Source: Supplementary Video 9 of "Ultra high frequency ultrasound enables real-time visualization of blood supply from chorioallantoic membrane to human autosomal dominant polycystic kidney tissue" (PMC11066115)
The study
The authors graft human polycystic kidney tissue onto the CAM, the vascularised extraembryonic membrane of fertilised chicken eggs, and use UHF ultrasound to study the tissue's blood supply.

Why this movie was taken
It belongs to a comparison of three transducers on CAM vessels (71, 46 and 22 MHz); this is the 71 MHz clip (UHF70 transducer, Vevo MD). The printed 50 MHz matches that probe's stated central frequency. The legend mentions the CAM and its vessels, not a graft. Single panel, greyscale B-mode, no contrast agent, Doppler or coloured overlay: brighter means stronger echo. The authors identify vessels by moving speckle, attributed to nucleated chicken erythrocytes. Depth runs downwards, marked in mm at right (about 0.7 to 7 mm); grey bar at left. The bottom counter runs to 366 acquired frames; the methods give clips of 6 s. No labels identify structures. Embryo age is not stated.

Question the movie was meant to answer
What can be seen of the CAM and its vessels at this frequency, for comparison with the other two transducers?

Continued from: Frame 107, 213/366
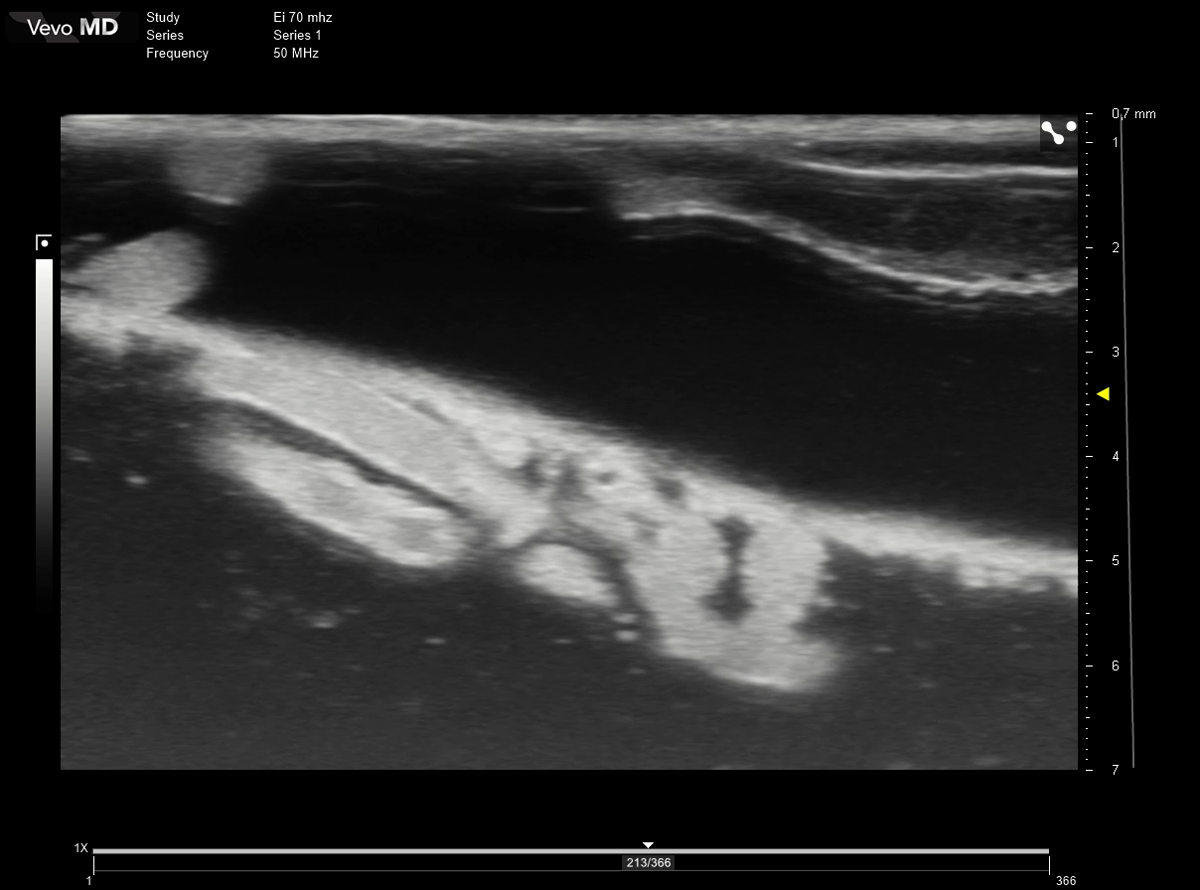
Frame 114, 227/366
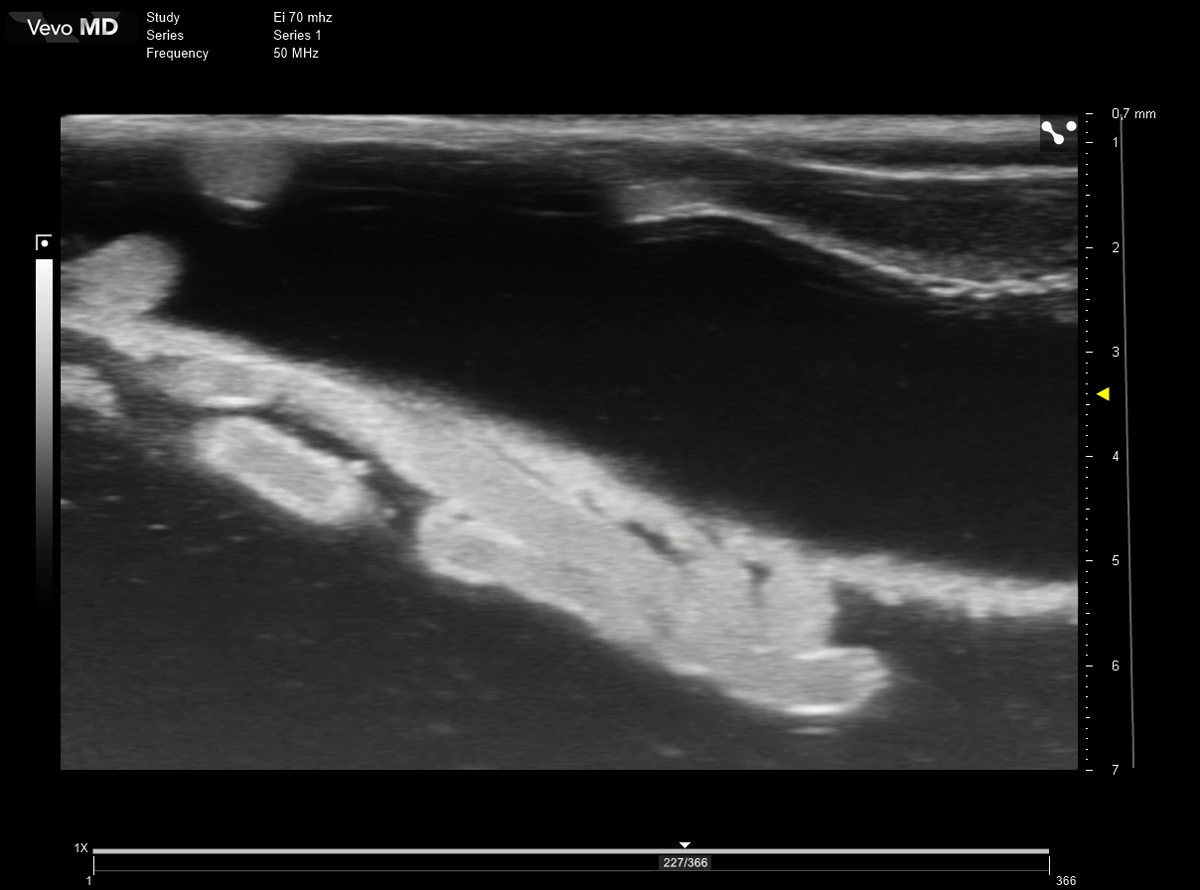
The deep membranes keep sinking away from the CAM, but the swing is slowing: the far sheet drops about 0.4 mm in 0.23 s, while the other end sinks only about 0.1 mm. An embryo or amnion push running out could do this, as could a settling disturbance of the egg. The first CAM body drifts about 0.2 mm toward the second, which barely moves, so rigid probe movement cannot explain it all. The edge body draws back nearly 0.3 mm the opposite way and then starts forward, which is the next stroke of its rhythm.

Vessels and folds again cross the slice. The cleft between the looped limbs narrows to a small notch, and the limbs and their neighbours merge into one nearly solid mass; pressing together may add to this. The larger lower lobe divides into two, one a detached oval with bright rim and duller core like that at clock 87, perhaps the same fold revisited.

The lowest projection gains two bright borders around even speckle. A vessel wall around blood fits best if this is the lower bend of the loop, though any smooth surface facing the beam would reflect similarly; the faint line beneath is probably a reverberation.

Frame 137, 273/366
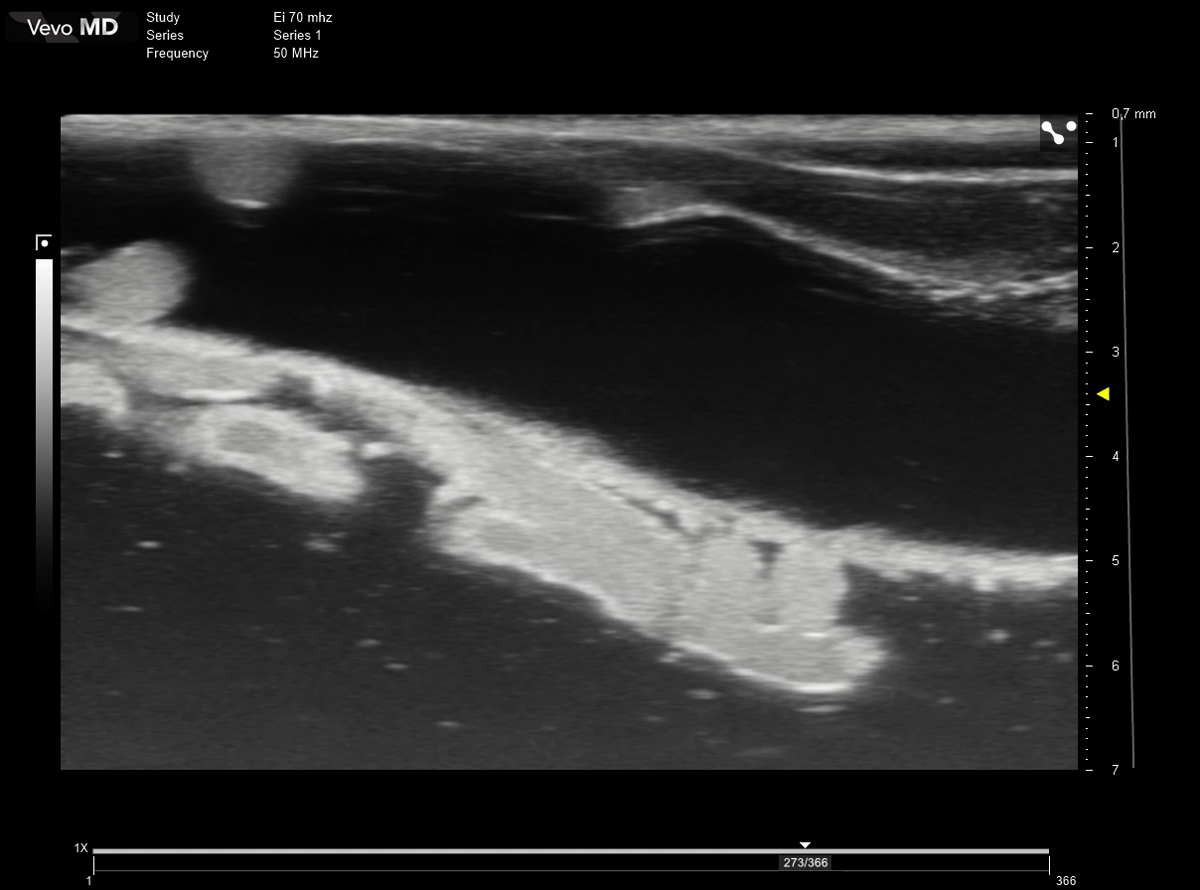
The deep membranes swing back toward the CAM, this time pivoting the opposite way. Over about 0.75 s the far sheet rises 0.2 to 0.3 mm and the lowest projection about 0.2 mm, while the end with the edge body dips and returns to level. The slow part of the motion looks as expected if the embryo or amnion has relaxed and displaced membranes are settling back. The CAM bodies hardly move.

With that slow swing subsiding, the faster rhythm stands out. The edge body reaches furthest near clock 237 and 263, about 0.4 s apart, drawing back 0.2 to 0.25 mm between, and the membranes below rise in small steps of a few hundredths of a millimetre at a similar pace. Since the CAM stays still meanwhile, probe tremor is unlikely and heartbeat remains the best explanation.

With less slice change, the same structures can be followed throughout. The detached oval's elongated dull core shrinks to a small patch at one end while its bright rim persists, consistent with a core running obliquely through a fold. Beside it, speckle in the broad sloping tract is still replaced between frames, as in the first CAM body and the edge body, so blood is probably flowing in all three. More discrete scatterers appear in the fluid below, probably yolk particles drifting into the plane.

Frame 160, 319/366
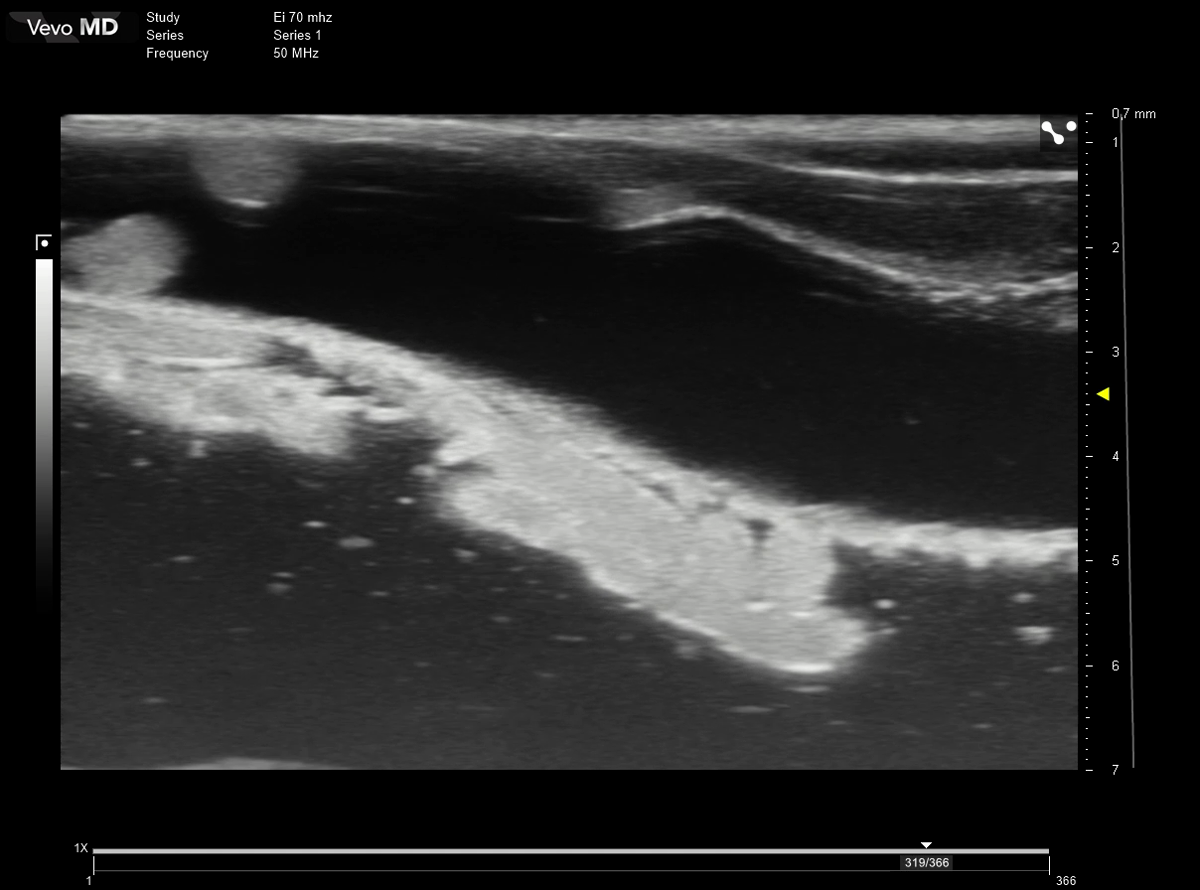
The deep membranes move toward the CAM almost as one sheet, rather than pivoting: over about 0.75 s, the end with the edge body rises about 0.3 mm and the far sheet and lowest projection about 0.2 mm. The CAM bodies stay still. A prominent scatterer under the detached oval also keeps its depth while drifting sideways, so the membranes move relative to both CAM and fluid, which argues strongly against probe movement here. An embryo or amnion push, or return after one, remains likely. By the end, a smooth reflecting surface enters at 7 mm, perhaps another yolk sac fold or part of the embryo.

The edge body keeps its beat on top of this rise, reaching furthest near clock 287 and 313. Each stroke has the same form: a slow advance and a quicker retreat, with both of its sides moving together. It is therefore rocked bodily more than it swells, as a vessel loosely held would be by each pulse.

The oval loses its separate outline: tissue fills the gaps around it and its dull core becomes indistinct. It was therefore probably a cut through a fold attached nearby, although the rise could also press folds together. More particles appear below, consistent with suspended yolk.

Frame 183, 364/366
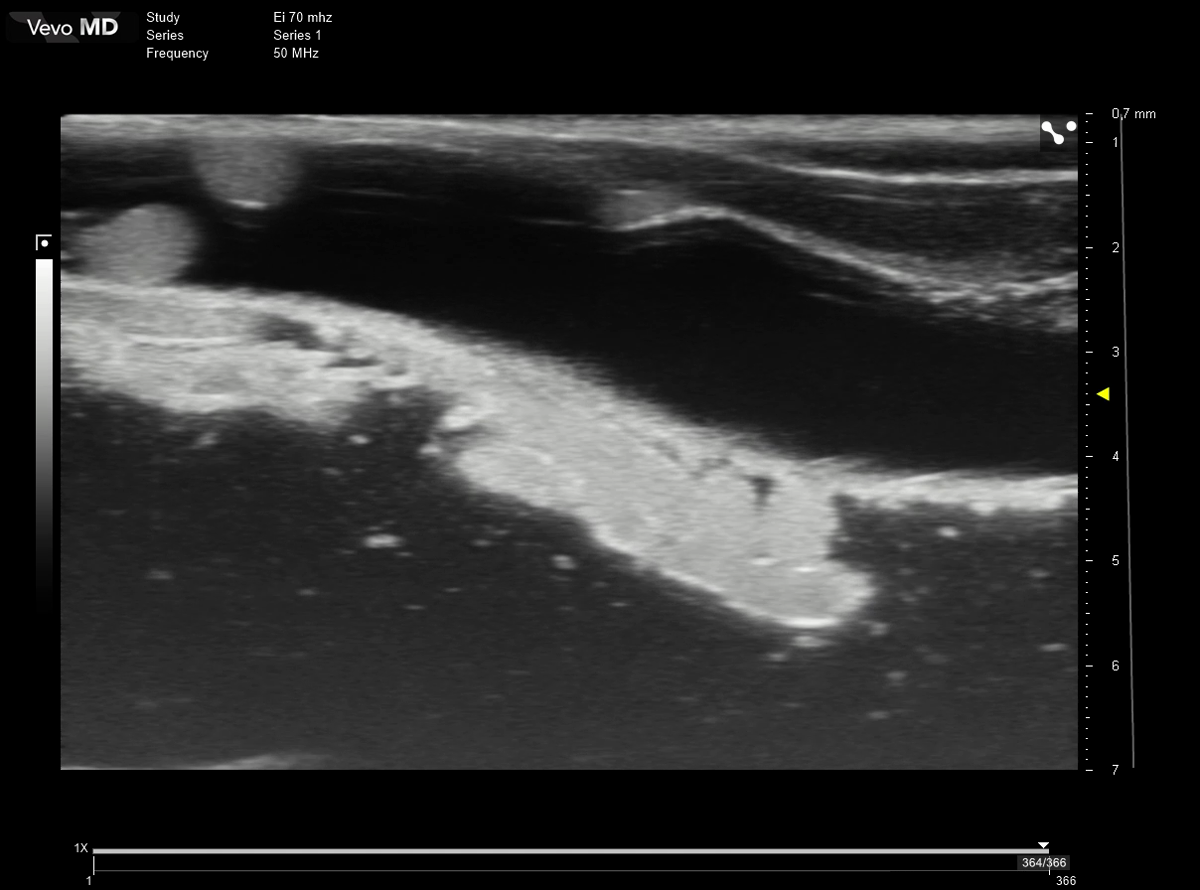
The deep membranes finish their return toward the CAM by pivoting again. Over about 0.75 s the far sheet and lowest projection rise 0.4 to 0.5 mm, while the end under the edge body rises only 0.1 to 0.2 mm. The rise slows and nearly stops by clock 356, as expected of tissue settling after an embryo or amnion push. Allantoic fluid above must shift aside. The CAM bodies stay still, and the prominent particle below drifts sideways at nearly constant depth, so the membranes themselves move.

The surface near 7 mm climbs, then sinks while the sheet holds its height, so it is probably not lifting the sheet directly.

The cleft between the looped limbs deepens to a dark round base, then fades, again suggesting a loop shifting through the slice. The edge body becomes a nearly complete, evenly speckled oval resting on the membrane, and it strokes again near clock 338 and 361, still about 0.4 s apart.

Even with the bulk motion nearly over, echoes inside the first CAM body, the edge body and the sloping deep tract are still replaced between frames while their surroundings keep their pattern. Blood flow is the likeliest cause; its direction and speed cannot be read here.

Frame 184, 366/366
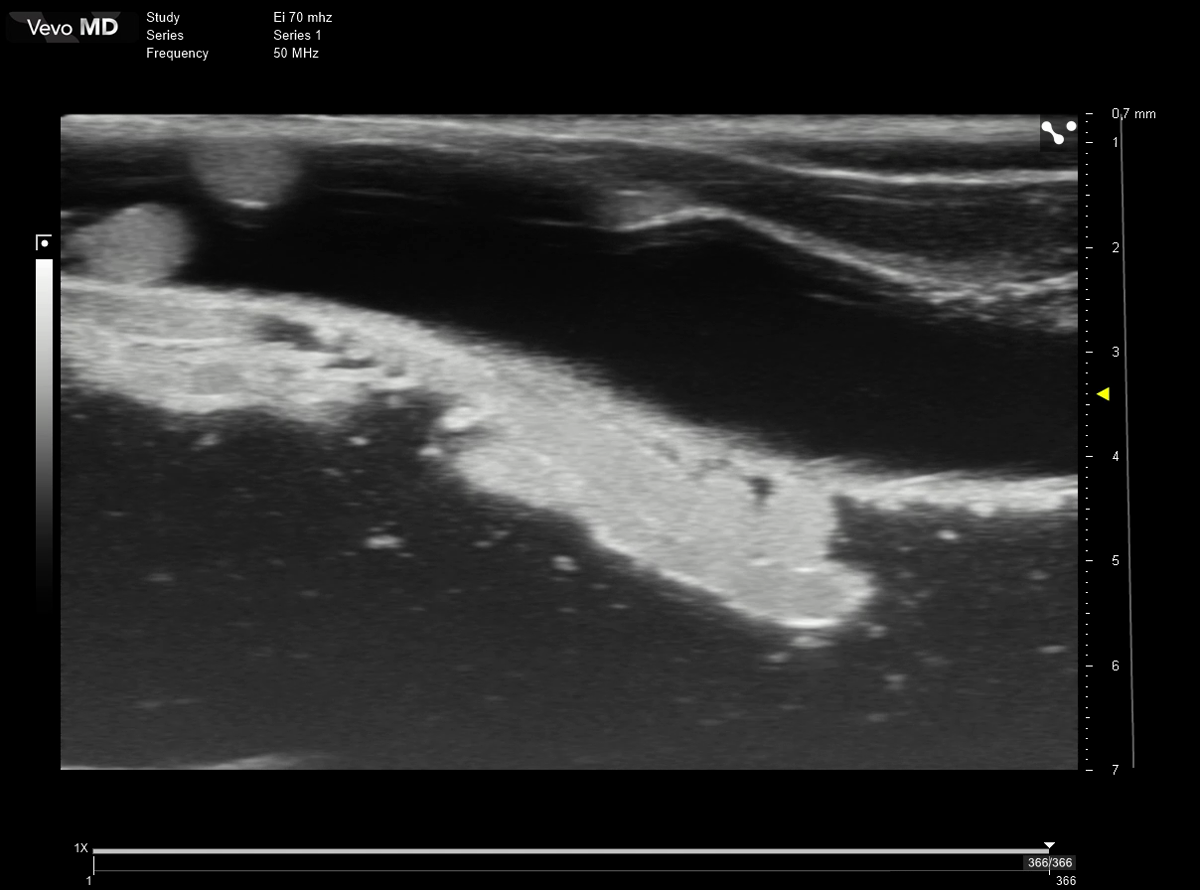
The deep membranes have essentially come to rest over these last few hundredths of a second. The folds, the far sheet and the suspended particles hold their places, as do the CAM bodies, so the push that drove the earlier rise appears spent, at least briefly.

Only the edge body moves noticeably: its free side draws back by just under 0.1 mm, while the membrane beneath it stays put. This continues a retreat that began near clock 361 and repeats, in size and speed, those seen about every 0.4 s before. It is thus one phase of the 2.5-per-second rhythm, most likely the embryo's pulse rocking a loosely attached vessel, rather than a chance slice change. The heart itself is never in view, so the link stays inferred. A small duller patch in the membrane below might be a vessel core within a fold.

The clip ends with a blood supply that can be recognised without contrast agent: rapidly replaced speckle marks probable flow in a vessel under the CAM and in larger vessels on and within the deeper membrane.

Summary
The CAM, the chick embryo's respiratory membrane, carries blood pumped by the embryo's heart. Here it probably lies among the uppermost layers, with two vessel-like bodies beneath it. Nearly echo-free fluid, probably allantoic, separates it from a deeper layer that is most likely yolk sac wall, carrying both folds and large vessels and bathed below by particle-bearing fluid, probably yolk.

The largest movement was that of the deep layer. Its middle sank 0.5 to 0.6 mm by clock 41 (0.6 s, if the clip lasts 6 s), reversed quickly, and rose until about clock 197 (3.2 s), tilting as it went. It then sank until about clock 230 (3.8 s), chiefly at the far sheet, and rose again until nearly at rest by clock 356 (5.8 s). Embryo movement or amnion contraction probably drove this, although a shared sideways slide around clock 184 to 213 implicates egg or probe movement too. Lobes repeatedly split, joined and vanished, best explained by tissue crossing the slice. The CAM held its depth within about 0.1 to 0.2 mm.

Beneath this ran a faster rhythm. The edge body on the deep membrane advanced and drew back about every 0.4 s from at least clock 94 to the end, usually by 0.2 to 0.3 mm and once by 0.6 mm. That is about 150 per minute, probably the embryo's pulse.

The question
The movie largely answers it. At this frequency the CAM region appears as distinct thin layers, and the first body beneath it, 0.8 to 0.9 mm wide with a bright lower border, behaves as a perfused vessel: its outline holds while its speckle is replaced every 0.03 s, unlike the still tissue beside it. The second body shows this only in part. The edge body and a sloping tract about half a millimetre wide with a looped continuation, within the deep layer, behave similarly after their motion is allowed for. The deep tract is less secure, because its speckle contrast is low. Direction and speed cannot be read, and the capillary bed is not resolved. Folds, clefts and particles remain visible to about 6 mm. In the companion clips the displayed field reaches 14 mm at 46 MHz, including the embryo and what seems to be the same looped structure, and 26 mm at 22 MHz, where in the frames viewed the CAM is a coarser band without clear round vessel sections.

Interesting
1. The edge body beats at about 2.5 per second while the CAM stays still, with a slow advance and quick retreat. Chick embryos average about 150 beats per minute on day 4 and 206 to 231 in the second half of incubation (PMC6891743); cooled eggs fall below 160 (PMC10188421). I am confident of the rhythm and fairly confident that it is the pulse of a young or cooled embryo. Simultaneous ECG, or rewarming the egg, would test it.

2. The smooth deep lobes, including the limbs around the keyhole cleft, may be one large looping vitelline vessel, whereas the detached oval with a duller core seems to be a fold, since its echoes travel with it. Confidence is moderate for both. Doppler and three-dimensional scanning followed by matched histology would test this.

3. The deep membranes also move slowly by 0.2 to 0.6 mm while the CAM usually stays still, notably at clock 273 to 364. This could report embryo motility or amnion contraction. I am fairly sure of the relative movement but unsure of its driver. Imaging embryo and amnion together, with the probe clamped, before and after neuromuscular blockade (which should spare amniotic smooth muscle) would test it.

